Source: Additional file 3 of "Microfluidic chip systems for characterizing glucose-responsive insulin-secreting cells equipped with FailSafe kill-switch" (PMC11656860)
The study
The authors work with pancreatic beta cells of transgenic mice in which doxycycline (dox) can switch on the reprogramming factors Oct4, Klf4, c-Myc and Sox2 (OKMS) after tamoxifen-activated Cre has acted in insulin-expressing cells. They aim to stop reprogramming part-way and derive cell lines.

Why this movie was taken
It belongs to a pilot with islets from quadruplet transgenic mice, isolated and followed in culture by confocal fluorescence video microscopy. Green is EGFP driven by the mouse insulin promoter, marking beta cells (a second transgene adds only very weak EGFP after Cre excision). Red is mCherry linked to the OKMS cassette. There is a with-dox film and a without-dox film; this file is captioned as without dox, but the two may have been exchanged, so the dox condition is uncertain. Single panel, 85 frames; no clock is printed and the frame interval is not stated. Scale bar 100 µm.

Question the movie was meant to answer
How do the insulin-promoter and OKMS reporter signals in a cultured islet behave over time under the given dox condition?

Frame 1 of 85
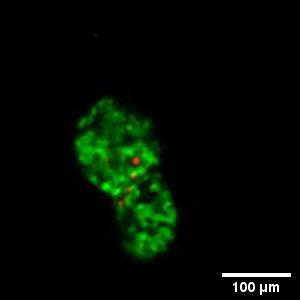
This is an isolated mouse islet, a mini-organ of endocrine cells about 240 µm long, in which beta cells normally couple to one another and release insulin in response to glucose. EGFP reports activity of the insulin promoter, so it marks beta-cell identity. It fills most of the tissue in both lobes, as expected for a mouse islet, where beta cells predominate. The unlabelled gaps, including those at the waist between the lobes, probably hold alpha, delta or vascular cells, spaces left by isolation, or beta cells with little EGFP.

The experiment asks whether beta cells keep this identity when OKMS can be switched on. Tamoxifen-activated Cre should restrict the cassette to insulin-expressing cells, and dox should then drive it, with mCherry reporting its expression. In other systems, OKMS tends to silence the specialised programme of the starting cell.

At the start the islet is strongly insulin-promoter active, with mCherry limited to one bright, roughly cell-sized spot in an EGFP-poor pocket and a few weaker ones near the waist, some overlapping EGFP. These could be early or leaky OKMS expression, or autofluorescence from dying cells. With the dox condition uncertain, a single frame cannot decide; spread of mCherry through EGFP-positive cells would favour induction.

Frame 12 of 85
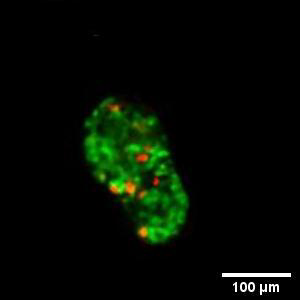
A scattered minority of islet cells is probably switching on the OKMS cassette, one by one. From about frame 7, mCherry strengthens at the waist, then at the tip of the lower lobe and the far end of the upper lobe. Several of these spots overlap EGFP, including an EGFP-bright patch on the waist margin that gains mCherry, as expected if Cre restricted the cassette to beta cells. The overlap need not mean the insulin promoter is still active, because EGFP is long-lived. Most of the islet remains EGFP-positive without visible mCherry.

This favours induction over stable background, but does not settle the dox condition: leaky expression, autofluorescent dying cells, or cells shifting into the optical plane could contribute. The new mCherry-only spot in the EGFP-poor pocket is especially ambiguous.

Meanwhile the islet shortens to roughly 220 µm and its waist becomes shallower. Such compaction probably reflects cell–cell adhesion and actomyosin tension, as in other cultured aggregates.

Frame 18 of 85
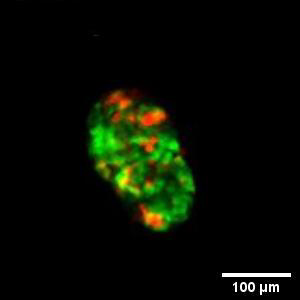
The islet now has many more OKMS-reporter-positive cells in view, after a slow rise and then a jump. From frames 12 to 15 the mCherry area grows by about two-fifths, mainly as existing double-positive sites enlarge and brighten, which still fits gradual, cell-by-cell activation. The two mCherry/EGFP patches at the waist draw together, probably as cells shift during compaction. At frames 16–17 the weaker mCherry sites thin out together, and the mCherry-only spot in the EGFP-poor pocket disappears, while EGFP elsewhere stays bright. Such a shared loss is more likely a detection change than cells dying or silencing the cassette.

At frame 18, mCherry abruptly occupies multicellular patches at the upper lobe's tip and shoulder, in the centre and at the lower tip. The islet outline and internal pattern change in the same step, so a recording gap, refocusing or islet rotation is likely, and the jump cannot give an induction rate. Several patches lie near earlier mCherry sites, so expression probably strengthened there and in neighbouring cells, consistent with OKMS induction but not proof of dox.

EGFP remains strong in much of the islet, including some mCherry-overlapping areas, so there is no clear loss of beta-cell reporter yet.

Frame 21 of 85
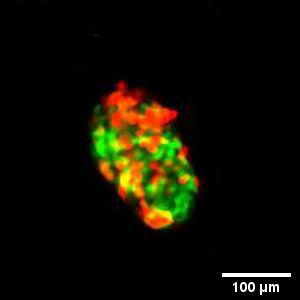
OKMS-reporter output is rising in place in many islet cells, best explained by cassette induction. mCherry patches that were separate at the upper lobe's tip and shoulder now form a nearly continuous band, and faint sites along both margins become bright. The internal pattern stays recognisable, so refocusing or rotation cannot easily explain this rise. Most of it comes in one step, by frame 19, and then slows; an uneven recording interval or higher mCherry gain could exaggerate that step.

The EGFP-bright waist-margin cells gain strong mCherry while retaining EGFP, which supports cassette expression in beta cells. Much of the lower lobe's outer flank and the EGFP-bright flank of the upper lobe stay largely EGFP-only, so activation is mosaic, probably reflecting incomplete Cre recombination or variable dox response. In the upper third of the islet EGFP falls from about two-thirds of the lower third's level at frame 19 to about half by frame 21. Bright mCherry does not hide it, because the two signals add rather than cover each other. Falling insulin-promoter activity is possible, but the upper band was already EGFP-poor before mCherry appeared, so lost identity is not shown.

Cells also bulge from the tip and shoulder, perhaps from loosened adhesion or extrusion. The pattern fits dox exposure better than its absence, without proving that the films were exchanged.

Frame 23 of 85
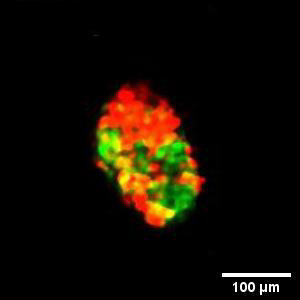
The OKMS-reporter domain now takes in nearly the whole upper lobe, but it does so in one step. At frame 22 both reporters dim slightly, and at frame 23 mCherry fills the gaps in the upper band and reaches the opposite shoulder, where there had been only weak EGFP. The outline and cell arrangement shift in the same step, so part of this gain probably comes from a recording gap, tissue rearrangement or a new optical plane. Continued cassette induction remains the best explanation for the longer trend.

EGFP in the upper third falls further, to about two-fifths of the lower third's level, so the two reporters are beginning to separate regionally. This could be the start of insulin-promoter loss where OKMS is strongest, or EGFP-poor tissue moving into the plane. Small mCherry/EGFP-overlapping spots within the domain suggest that some beta cells there still hold EGFP. Large EGFP-rich areas persist on both flanks and in the lower lobe, so the mosaic remains, although more mCherry now appears along the lower lobe's outer margin.

The tip knob disappears and the pointed shoulder becomes rounded, which weakens my suggestion of extrusion; cells shifting within a compacting islet fit better.

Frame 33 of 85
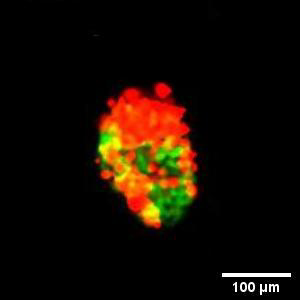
OKMS-reporter output keeps rising, now mainly by filling in existing territory. In the upper lobe, mCherry merges into an almost unbroken domain by frames 28–30. Mosaic activation persists, because much of the lower lobe's outer flank still shows EGFP without clear mCherry. Both reporters dim together at frame 26 and recover by frame 27, and EGFP dims again at frame 31 before recovering at frame 32. These dips are probably optical rather than changes in expression.

On the upper lobe's flank, just above the waist, beta cells that had been largely EGFP-only gain mCherry at their edges by frame 33 while their EGFP stays near its brightest. This is the clearest sign so far of cassette expression in cells that still hold EGFP. The waist-margin cells below them were already strongly mCherry-positive and keep moderate EGFP. Part of the flank gain, and the new mCherry along the opposite margin, arrives with a shift in cell arrangement after frame 31, so rotation or refocusing may contribute.

Rounded mCherry-positive bodies now project from the surface. A knob emerges at the upper tip by frame 29, and from frame 32 a nearly separate body lies nearby, perhaps the same one. This revives the extrusion idea I discounted at frame 23; loosened adhesion, cell death or outward migration are all possible.

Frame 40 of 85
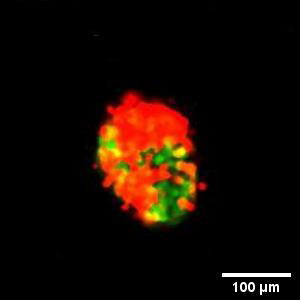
OKMS-reporter output is now spreading through the islet's centre, where mCherry-positive tissue from the two lobes becomes nearly continuous around shrinking islands of EGFP. Part of this gain arrives with shifts in cell arrangement between frames 35 and 38, so rotation or refocusing may contribute. From frames 38 to 40 the outline holds steady while mCherry fills more of the central gap, which fits rising expression or local movement of positive cells.

The waist-margin cells shift from mixed signal toward mCherry dominance. Their mCherry was already at the display ceiling, so the change comes from EGFP, which falls by about a third while the islet as a whole loses about a sixth. Falling insulin-promoter activity could do this, but the fall largely accompanies the frame 36–38 shift, so different cells entering the plane is an equal alternative. On the upper lobe's flank, just above, cells keep much stronger EGFP alongside mCherry, and the lower lobe's outer flank stays EGFP-rich, so the mosaic persists.

The nearly detached body at the upper tip settles back against the islet by frame 35 and is no longer distinct by frame 38, so it was probably not lost by extrusion, as I had suggested. Another rounded mCherry-positive body sits just off the lower flank from frame 38, possibly a shed or dying cell.

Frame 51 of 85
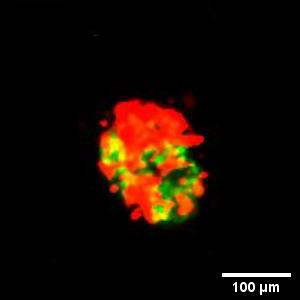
The islet's OKMS-reporter domain has stopped expanding, covering nearly nine-tenths of the tissue in view, and its cells are now mainly rearranging. mCherry still fills the upper lobe, but the central EGFP islands persist instead of closing. The upper lobe's flank cells, just above the waist, keep the islet's strongest EGFP and are now mCherry-positive almost throughout, so this once mostly EGFP-only group has switched on the cassette without visibly losing its beta-cell reporter. Long-lived EGFP still cannot prove that the promoter is active. An EGFP-containing strip also reappears at the waist by frame 47, perhaps from this group shifting downward.

In the lower lobe's outer flank, from about frame 44, EGFP-rich tissue breaks up around a dark gap while mCherry-positive patches enlarge beside it. Cells pulling apart, local death, reduced EGFP or a change of optical plane could each explain this.

The surface is restless: the upper lobe's shoulder projects, retracts by frame 45, bulges again and reaches out about 20 µm by frame 51, suggesting motile or blebbing cells. Rounded mCherry-positive bodies separate from the margins, and from frame 47 a faint one hovers 10–20 µm off the upper shoulder, consistent with weakened adhesion or shedding of dying cells.

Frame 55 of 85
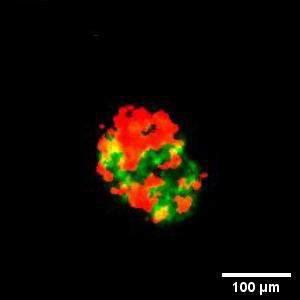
The islet pulls in its upper-shoulder projection: the finger-like process broadens into a peak by frame 52 and is gone by frame 53. That reversal suggests a motile or blebbing cell rather than one leaving the islet. A rounded mCherry-positive body beside the lower flank also rejoins the margin by frame 53, so not every separated body is shed.

At frame 55, the mCherry territory contracts by about a third throughout the islet in one step, and EGFP looks more continuous across the centre and lower lobe. Cells are unlikely to shut off OKMS and clear stable mCherry so synchronously; a change in focus, detection or display is more likely. EGFP was already present in these same places at frame 54 and did not rise, so the newly EGFP-only tissue is double-positive tissue whose mCherry dropped out of view. Weak or out-of-focus mCherry may therefore have enlarged the apparent OKMS territory earlier.

The upper lobe remains mCherry-dominant, and its EGFP stays at roughly two-fifths of the lower lobe's level, about the same as since frame 23. That fits strong cassette expression with a reduced beta-cell reporter, but not an ongoing loss. A small gap appears larger within it, which the same detection change could explain.

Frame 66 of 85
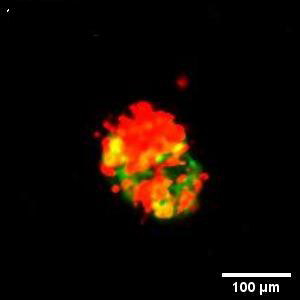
The islet's OKMS-reporter pattern largely recovers by frame 56, supporting an optical or detection cause for the frame 55 contraction. The upper-lobe gap largely closes in the same step, so it was not a lasting loss of cells.

After that the reporter balance hardly changes: mCherry covers about nine-tenths of the tissue in view throughout, and EGFP-only areas stay under a tenth. The islet mainly rearranges and compacts, with mCherry-positive cells bridging the lobes by frame 66. Cells at the lower tip and on the upper lobe's flank carry strong EGFP and mCherry together, and their double-positive patches look more uniform by frame 66. Beta-cell-derived cells can therefore express the cassette without visibly losing EGFP, though its persistence leaves current insulin-promoter activity uncertain.

A roughly cell-sized mCherry-positive body, already clear of the upper shoulder by frame 58, moves outward mainly between frames 59 and 61, then nearly stalls about 45 µm away. It may be one of the faint bodies that had hovered off this shoulder since about frame 47. This is the clearest separation so far. Its lack of visible EGFP could reflect identity loss, but dimness or defocus could hide it; migration and drift of a shed, dying cell both remain possible.

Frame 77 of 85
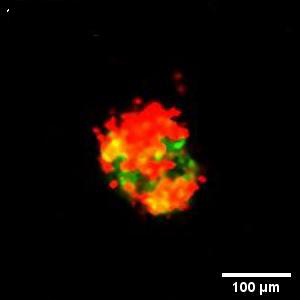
The islet's lower lobe becomes a nearly continuous OKMS-reporter domain, while positive cells elsewhere rearrange. Between frames 70 and 73, separate mCherry patches merge across what had been EGFP-rich strips on the outer flank. Overlap with EGFP remains extensive, supporting cassette expression in beta-derived cells without visible reporter loss. Further induction and cells moving together could both contribute.

Near the opposite shoulder, a double-positive patch becomes EGFP-dominant by frame 70 and stays so. An overlying mCherry-positive cell probably moved away; local loss of mCherry or a focal shift is also possible. The mCherry bridge between the lobes also opens by frame 73, so the bridging I described at frame 66 was not lasting.

The detached body resolves into two dimmer bodies by frame 70. Their spacing widens at frame 73, then narrows again. Division, fragmentation of a dying cell, or separation of two overlapping cells could explain this. Continued finger-like extension at the upper shoulder suggests motile or loosely held surface cells.

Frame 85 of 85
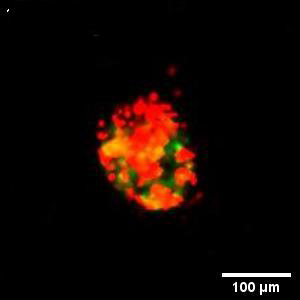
The islet's OKMS-reporter tissue is loosening into separate cells and cell-sized bodies, slowly until about frame 81 and faster thereafter. By frame 85 the upper lobe's shoulder above its double-positive flank cells has broken into rounded mCherry-positive bodies with dark gaps. A similar mass separates beside the EGFP-bright patch on the opposite flank by frame 84. The lower lobe splits too, so the continuous domain I described at frame 77 did not last. Weakened adhesion, apoptosis or outward migration could be responsible; in other work, c-Myc activation in beta cells caused apoptosis and islet shrinkage and, when death was blocked, partly repressed insulin (PMC8008953). The image also shifts abruptly at frames 82–83, so a change of plane may exaggerate the speed.

EGFP falls by about a fifth across the islet, and at least as much in mCherry-poor cells as in mCherry-bright ones. The upper-lobe flank cells therefore look more mCherry-dominant because their EGFP dims. A fall shared by both groups points to bleaching, focus or declining tissue health more than to a cell-by-cell OKMS effect, and many cells still carry both reporters.

The two detached bodies drift from about 20 to 33 µm apart.

Overall, mCherry's spread through beta-derived tissue favours dox induction. In the study's companion film, captioned as with dox, an EGFP-bright islet develops no visible mCherry, so the two films were very probably exchanged.

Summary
This islet consists mainly of beta cells marked by insulin-promoter EGFP. Cre should confine the OKMS cassette to insulin-expressing cells, where dox would switch it on, with mCherry reporting its expression. At frame 1 the bilobed islet is strongly EGFP-positive, with a few mCherry spots that multiply and enlarge slowly through frame 15. The reporter then appears in multicellular patches by frames 18–21, takes over the upper lobe by frames 23–30, and reaches the centre by frame 40. From then on it plateaus at nearly nine-tenths of the tissue in view, while cells rearrange. Shifts in cell arrangement accompany several jumps, so rates are unreliable; the dip at frame 55 reverses by frame 56 and is probably optical. Activation is mosaic: the upper lobe's flank gains mCherry only between about frames 23 and 51, and the lower lobe becomes nearly continuous only around frame 73. Meanwhile the islet compacts from about 240 µm to roughly 180 µm and rounds up, probably through adhesion and actomyosin tension. Its surface cells extend and retract, a cell-sized body lies clear of the islet by frame 58, and the margins loosen into rounded bodies by frame 85.

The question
The movie answers partly. The OKMS reporter rises from a few spots (frame 1) to patches (frame 21), then to most of the islet (frames 40–85). EGFP changes in two phases. Between frames 19 and 40 it falls by about a third in mCherry-bright tissue but only slightly in mCherry-poor tissue, as expected if OKMS lowers insulin-promoter activity; cells entering the plane could contribute. Later, EGFP dims in mCherry-poor cells too, so bleaching, focus or tissue health may explain that part. The two signals add in the image, so mCherry does not simply hide EGFP. Double-positive cells persist on the upper lobe's flank and at the lower tip to frame 85, so cassette expression need not erase the beta-cell reporter, although long-lived EGFP leaves current promoter activity unresolved.

The behaviour fits dox induction despite the caption. The companion film, captioned as with dox, shows an islet that stays EGFP-bright and develops no visible mCherry in 86 frames, so the files were very probably exchanged. One islet per condition, possibly unmatched display settings and an unknown frame interval still cannot establish kinetics.

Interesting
1. The upper lobe's cells become mCherry-positive early and almost uniformly, while those of the lower outer flank lag (frames 21–55). The upper band was already EGFP-poor before mCherry appeared, so its cells may have differed from the start. Recombination, dox access or cell state may vary regionally. I am fairly sure of the pattern, though focus affects its extent, and unsure of the cause. Recombination genotyping of sorted cells, dox titration and three-dimensional imaging could test it.

2. The upper-lobe flank cells go from mostly EGFP-only to double-positive while keeping the islet's strongest EGFP, whereas waist-margin cells lose EGFP around frames 36–40. This could reflect different resistance to identity loss, later induction on the flank, or a change of plane. Confidence is high for coexistence and low for resistance. Separate-channel tracking in three dimensions with a destabilised insulin-promoter reporter, plus insulin and MafA staining, would distinguish these.

3. The margins shed mCherry-positive bodies with little or no visible EGFP (frames 58–85), and the companion islet without mCherry stays intact. This could be apoptosis, loosened adhesion or migration, perhaps driven by c-Myc, which causes beta-cell apoptosis in other mice (PMC8008953). I am confident that bodies separate, but not of their fate. Caspase and viability dyes, E-cadherin imaging, and comparison with islets lacking c-Myc or dox could test this.

